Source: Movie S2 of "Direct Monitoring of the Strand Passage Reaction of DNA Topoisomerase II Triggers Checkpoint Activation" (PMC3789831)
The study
The authors use budding yeast carrying various mutant forms of topoisomerase II (Top2), the enzyme that passes one DNA helix through another, and test whether and how each affects cell cycle timing before anaphase. Earlier work had found that the top2-B44 mutant has a delay before anaphase that needs the spindle checkpoint protein Mad2.

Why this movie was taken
To follow Mad2 in living top2-B44 cells through complete cell cycles. The cells express Mad2 tagged with three tandem GFPs (grey level; brighter means more signal), with no microtubule drug added. They grow in a micro-fluidic chamber at controlled temperature (value not given for this movie) on a DeltaVision microscope. Single panel, one field with many cells, 37 frames. The text gives 2.5 min between images, so about 90 min if every image was kept; no clock or scale bar is visible in the first and last frames.

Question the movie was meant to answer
Where is Mad2-GFP in top2-B44 cells, and does its distribution change during the cell cycle?

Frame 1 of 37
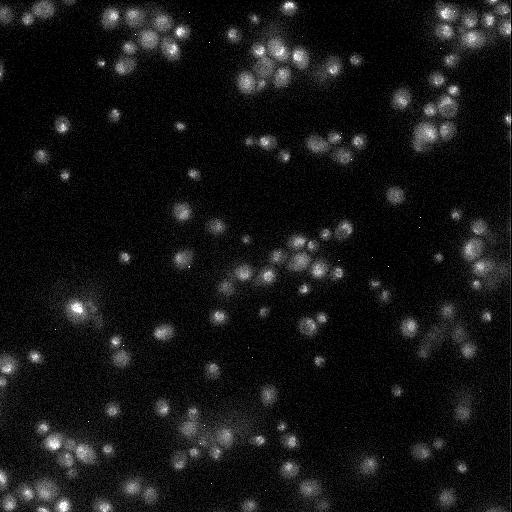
These are budding yeast in which Mad2-3xGFP reports the location of a spindle checkpoint protein. Each nucleus holds chromosomes whose kinetochores must attach to spindle microtubules before the sisters separate. In wild-type yeast, much of Mad2 sits with Mad1 at nuclear pores (PMC4695854); kinetochores lacking attachment recruit the pair and convert Mad2 into a form that inhibits Cdc20, so the APC/C cannot trigger anaphase. Top2 normally removes the intertwining between sister DNAs. The top2-B44 mutant delays before anaphase and needs Mad2 to do so, but why is open: altered Top2 activity could disturb centromeres or their attachment, or could signal to the checkpoint by another route. If kinetochores recruit Mad2, a compact nuclear focus should appear before anaphase and then disperse.

At this moment most cells hold Mad2 in a brighter, often off-centre patch, probably the nucleus, above a fainter cytoplasmic haze; darker areas in some larger cells are probably vacuoles. Several cells have one or two brighter spots within the patch, which could be pore-associated or kinetochore-bound Mad2; one frame cannot tell. The mix of cell sizes and small-large pairs suggests an unsynchronised population. One exceptionally bright cell has the same layout as the rest, a compact patch over a dimmer cell body, so it may simply hold more Mad2; an unhealthy cell is also possible. Single-pixel specks are detector noise, not Mad2 foci.

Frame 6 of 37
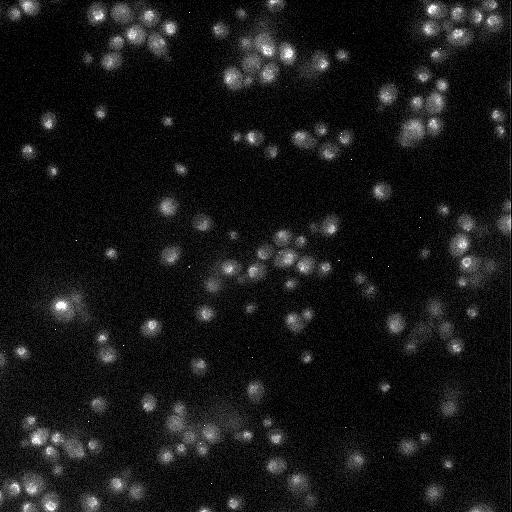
Over about 12 minutes, if every image was kept, Mad2 stays concentrated in the probable nucleus of most cells, with no field-wide shift in its distribution. That fits an unsynchronised population in which only a few cells should be near anaphase at once.

Individual cells do differ. One isolated cell right of centre begins with nearly even signal and then holds a stronger off-centre patch through the later frames. Its Mad2 may be gathering in the nucleus, but the nucleus could also have moved into focus. In a cell at the right-hand cluster, Mad2 now outlines a small ring with a brighter spot. This resembles a nuclear rim, as expected for Mad2 held at pores with Mad1, and supports reading the patches as nuclei.

Several bright spots appear or fade between neighbouring frames, so I would not yet call any of them kinetochore recruitment. No cell clearly shows a focus forming, persisting and dispersing at nuclear division.

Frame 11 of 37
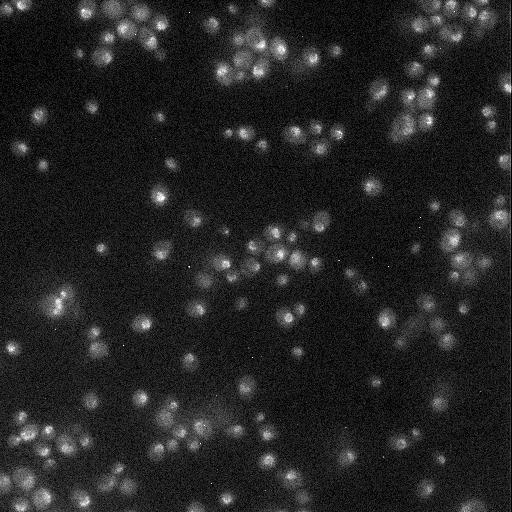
One top2-B44 cell now begins to divide its nucleus. The exceptionally bright cell keeps one compact Mad2 patch through frame 8 while a faint bud shows beside it; in frame 9 the patch reaches toward that bud, in frame 10 it breaks into spots and dims, and now a chain of spots runs from the mother into the bud. This is probably anaphase in a living cell that simply holds much Mad2, with the nucleus drawn through the neck. The spots could be parts of a stretched nucleus or kinetochore clusters; a single plane does not say which.

Most other cells still keep Mad2 concentrated in the probable nucleus. A large cell in the upper right has a faint, small bud that enlarges while its strong patch stays in the mother and changes shape, as expected before its nucleus divides. The isolated cell right of centre holds its off-centre patch at nearly constant strength, which fits a stable nuclear pool; the ring in the right-hand cluster has gone, probably as that nucleus shifted in the focal plane.

In a cell toward the upper left, the patch tightens and its peak rises by about a third between frames 9 and 11. This could be Mad2 gathering at kinetochores, or the nucleus coming into focus; whether it lasts will matter.

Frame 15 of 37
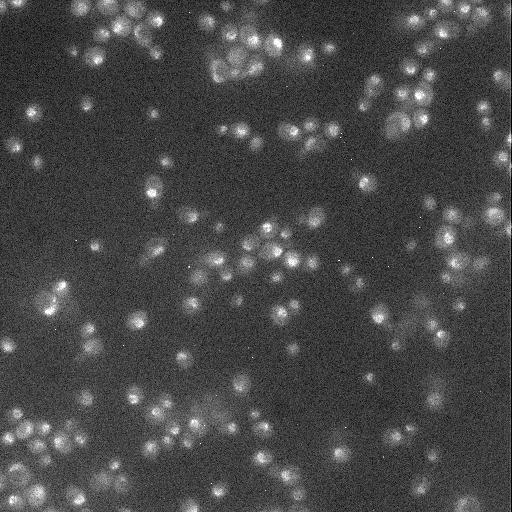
The large upper-right cell now divides its nucleus. Its Mad2 patch, confined to the mother at frame 11, stretches toward the bud one frame later, when a small spot first shows in the bud. By frame 13 the bud holds a separate patch, and it persists while the mother's patch ends up at the far side from the bud. The spindle is probably pulling one chromosome set through the neck, carrying nuclear Mad2 along. So this top2-B44 cell does enter anaphase, and the switch takes only a few minutes, as expected once APC/C is released and cohesin is cut. The exceptionally bright cell goes further along the same path: its nucleus becomes two end patches, in mother and bud, still joined by a thin strand. A budded cell in the upper-left cluster probably divides too, its bud going from faint to strongly labelled. Left of centre, another cell's patch elongates toward its bud, perhaps an earlier stage.

As the upper-right cell divides, its peak Mad2 signal falls by about 30% in one frame, yet mother and bud together keep about the same total. Mad2 is therefore spread or shared rather than lost; release from kinetochores and stretching of one nuclear pool would both do this.

The upper-left cell whose patch tightened earlier still holds it, compact and bright, as its own bud becomes visible. That is the best candidate so far for a lasting pre-anaphase focus.

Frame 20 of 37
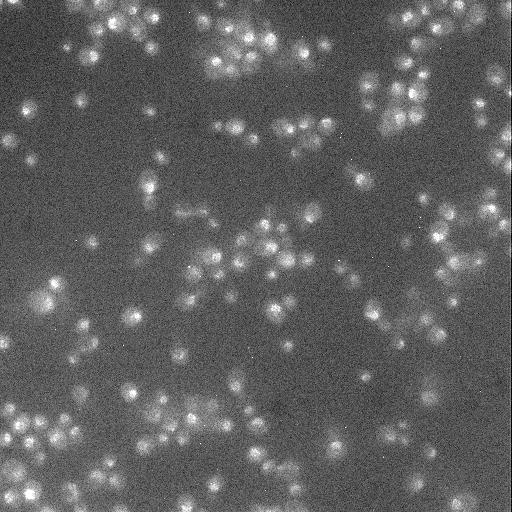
Several top2-B44 cells go through anaphase in this interval, and Mad2 traces the dividing nucleus. Left of centre, a budded cell starts with a compact Mad2 patch on the bud side of the mother. The patch weakens, draws out by frames 18-19 and now forms a thin bar into the bud with a brighter end there. Yeast keep the nuclear envelope closed in mitosis, so this is probably nuclear Mad2 in an envelope stretched by the elongating spindle. The brighter patch could have been kinetochore-bound Mad2 released before anaphase, but a nucleus shifting focus would look similar.

A cell in the group above centre already has a bud spot by frame 16, and it persists; a lower-left cell now has separate patches in mother and bud, and the exceptionally bright cell has completed its split. Just above the bar, the upper-left cell with the long-held compact patch has kept it for about 25 min, if all images were kept, while its bud grew; the bud now gains a little signal, perhaps the first sign of the nucleus entering.

The cell with an angled bud sends its whole bright patch to the pole away from the bud in frames 16-18, then has it back beside the neck. Mothers elsewhere do this as their nuclei divide, but here the bud stays faint and diffuse. Either its daughter nucleus lies out of focus or the undivided nucleus only moved.

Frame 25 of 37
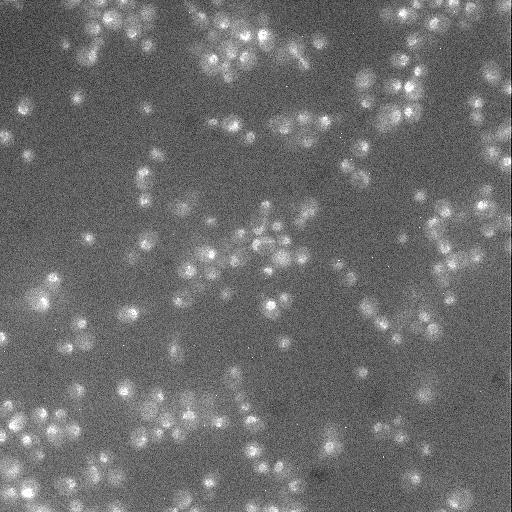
Anaphase runs in several top2-B44 cells over this interval, and the clearest is the upper-left cell above the earlier bar. Its compact Mad2 patch, held from about frame 10 to 21 (roughly 28 min if all images were kept), loses about a quarter of its peak in one frame as the nucleus draws into the bud. A thin strand joins the two halves in frames 22-24, and the mother's half moves to the far pole; now the patches are separate. The isolated budded cell right of centre likewise fades in the mother at frames 21-22 as its bud gains a spot; the cell now beside it has probably drifted in. A cell lower right does the same. This repeated order fits Mad2 leaving kinetochores once the checkpoint is satisfied. However, mother and bud together keep nearly the same total signal in all three, so stretching and sharing one nuclear pool could also explain the dimming.

In the central cluster, a nucleus forms a bar through the neck at frame 24 and now has separate mother and bud patches. Its larger neighbour's nucleus stretches across the mother from frame 21, and the small bud beside it gains a spot at frames 23-24 while a thread still joins them, so this cell is dividing over about the same time as the upper-left one. Above centre, another nucleus is just stretching into its bud. These cells overcome the delay, but its length cannot be measured here.

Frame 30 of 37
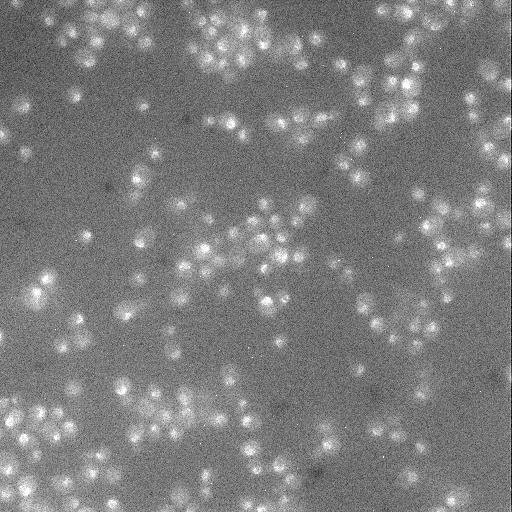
More top2-B44 cells leave their pre-anaphase state and divide the nucleus, and two give better-timed examples of Mad2's change. At the right end of the row above the central cluster, a cell keeps a compact, bright patch beside a nearly unlabelled bud through frame 29, about 10 min if all images were kept. Only now does it stretch through the neck. A lone cell near the bottom, left of centre, also starts with a bright patch, elongates in frame 29 and now has dimmer patches in mother and bud. In the group above centre, a further cell's bright patch stretches into its bud at frame 27 and splits. This order fits Mad2 held at kinetochores and released at anaphase, but division of the nuclear pool or a focus change could explain the dimming.

Earlier divisions finish: the stretched nucleus above centre and another at the upper right of the central cluster are now separate patches. In the larger central cell the thread is gone by frame 26, with one patch left in the mother and another in the small bud beside it.

The upper-left cell keeps separate mother and bud patches through frame 29, then the daughter's patch is lost from view, probably as the daughter tips out of focus. The mother's patch has become compact and bright again although its nucleus has already divided, so a compact patch alone does not mark a cell waiting for anaphase.

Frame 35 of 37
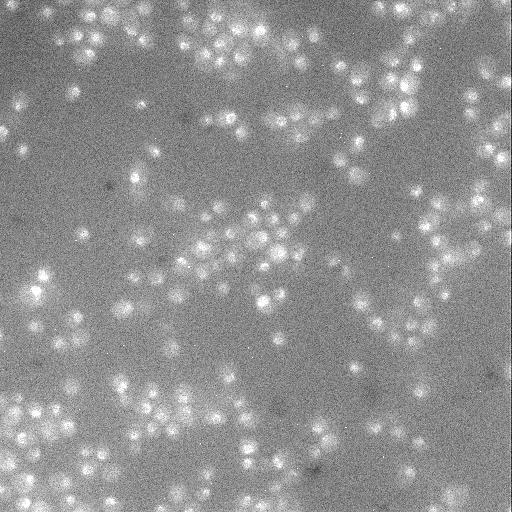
Anaphase runs to completion in the cell at the right end of the row above the central cluster. Its nucleus, stretched through the neck at frame 30, resolves into two weaker Mad2 patches of similar strength over the next few frames. After about 10 min of a bright patch, the peak settles about a third lower. That fits checkpoint silencing followed by nuclear division, though halving the nuclear pool could also dim each patch.

Lower right of centre, a budded cell shows the same sequence: the mother's bright patch weakens and the bud gains a spot, probably as its nucleus divides. The upper-left cell that divided earlier keeps its compact, bright patch in the mother, with only a faint, blurred body beside it. Because its nucleus has already split, this patch should not be read as the Mad2-dependent delay before anaphase; the faint body is probably its daughter out of focus, or less likely a new bud.

The cells that appear at frame 32 beside formerly isolated neighbours left of centre are probably carried in by medium flow; they arrive fully formed, too abruptly for budding.

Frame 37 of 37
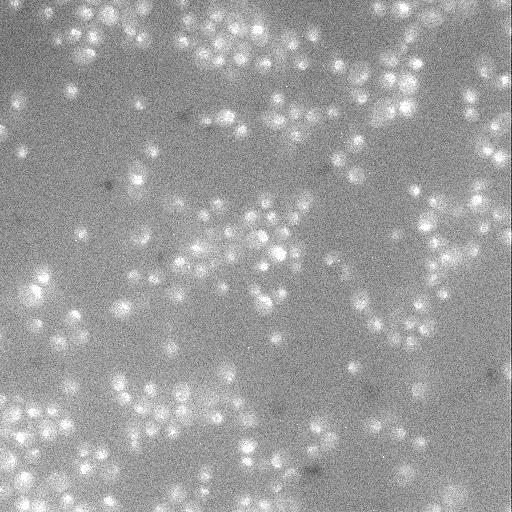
At least two more top2-B44 cells enter anaphase here, within about 5 min if all images were kept. Just below the central cluster, a cell holds an intense, compact Mad2 patch beside a nearly unlabelled bud. One frame later the patch narrows toward the bud, and now the mother is dimmer and the bud has its own signal. A budded cell at lower left likewise stretches its nucleus through the neck and separates it into two patches. In the first cell the patch spreads and dims as division begins, which fits Mad2 leaving kinetochores, though sharing of the nuclear pool or a focus change remains possible; the patch is at the brightness limit of the image, so the size of the drop is not reliable.

The upper-left cell that divided earlier still has a compact, bright patch in the mother.

Overall, Mad2 distribution does change with the cycle: often compact and bright before anaphase, weaker and split as the nucleus divides, while the total in mother and bud changes little. That is consistent with checkpoint engagement without drug, but a compact patch can also return after division. Proving kinetochore binding would need a kinetochore marker, and proving an abnormal delay would need wild-type cells.

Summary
In budding yeast, kinetochores lacking proper attachment recruit Mad2, which restrains APC/C-Cdc20 and so holds off anaphase. Wild-type Mad2 otherwise sits largely at nuclear pores (PMC4695854), so nuclear signal alone does not mean the checkpoint is on. Times assume every image was kept. In these unsynchronised top2-B44 cells, Mad2 stayed concentrated in the probable nucleus. The first clear division was in the exceptionally bright cell, whose nucleus stretched into its bud from about 20 min and was split by about 37 min. A large upper-right cell divided at about 27-30 min. More followed at about 37-60 min: one left of centre whose nucleus formed a thin bar at 47 min, and an upper-left one that held a compact patch from about 22 to 50 min before dividing. The nuclear envelope stays closed in yeast mitosis, so Mad2 probably traced the elongating nucleus. Further divisions ran to 90 min. The top2-B44 cells can therefore pass into anaphase.

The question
Partly. Mad2 is mainly nuclear in top2-B44 cells, and its distribution changes with the cycle: often compact and bright before anaphase, then dimmer and divided between mother and bud. The best examples are frames 10-25 (upper-left cell), 11-15 (upper right), 18-20 (bar left of centre), 20-22 (isolated cell right of centre) and 26-35 (right end of the row above the central cluster). In nine cells followed through division, the peak fell by about 16-37%, while the summed mother and bud signal stayed at 0.82-1.07 of its earlier value. This fits Mad2 at kinetochores being released at anaphase. The movie does not prove it: nuclear-pore Mad2, focus changes and sharing of one nuclear pool could look similar. With no wild-type cells, it cannot show that the pattern or delay is abnormal.

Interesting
First, cells seem to hold the compact patch for different times. The upper-left cell keeps one for about 28 min before dividing, and one below the central cluster keeps a bright patch for at least 45 min before stretching at the end. Checkpoint signal may vary between cells. Confidence is low, since faint young buds hide cycle stage; time budding to anaphase with a spindle marker, with and without Mad2.

Second, in several cells a thin Mad2-labelled strand joins the two halves of the nucleus for about 5-12 min (the bright cell, the upper-left cell, the larger central cell). Residual catenation might slow separation, but it may be ordinary: in the companion Tub1-GFP movie, whose strain genotype is not given, anaphase spindles stay long for up to about 20 min. Confidence is low; compare tagged chromosome arms and spindle length in wild type and top2-B44.

Third, the upper-left mother's patch becomes compact and bright again within about 15 min of division starting. A compact patch may therefore reflect a small or well-focused nucleus rather than kinetochore binding. Confidence is moderate for the brightening, low for cause. Measure total Mad2 per nucleus in z-stacks with a kinetochore marker such as Mtw1, and a Mad1 mutant that cannot recruit Mad2 to kinetochores.

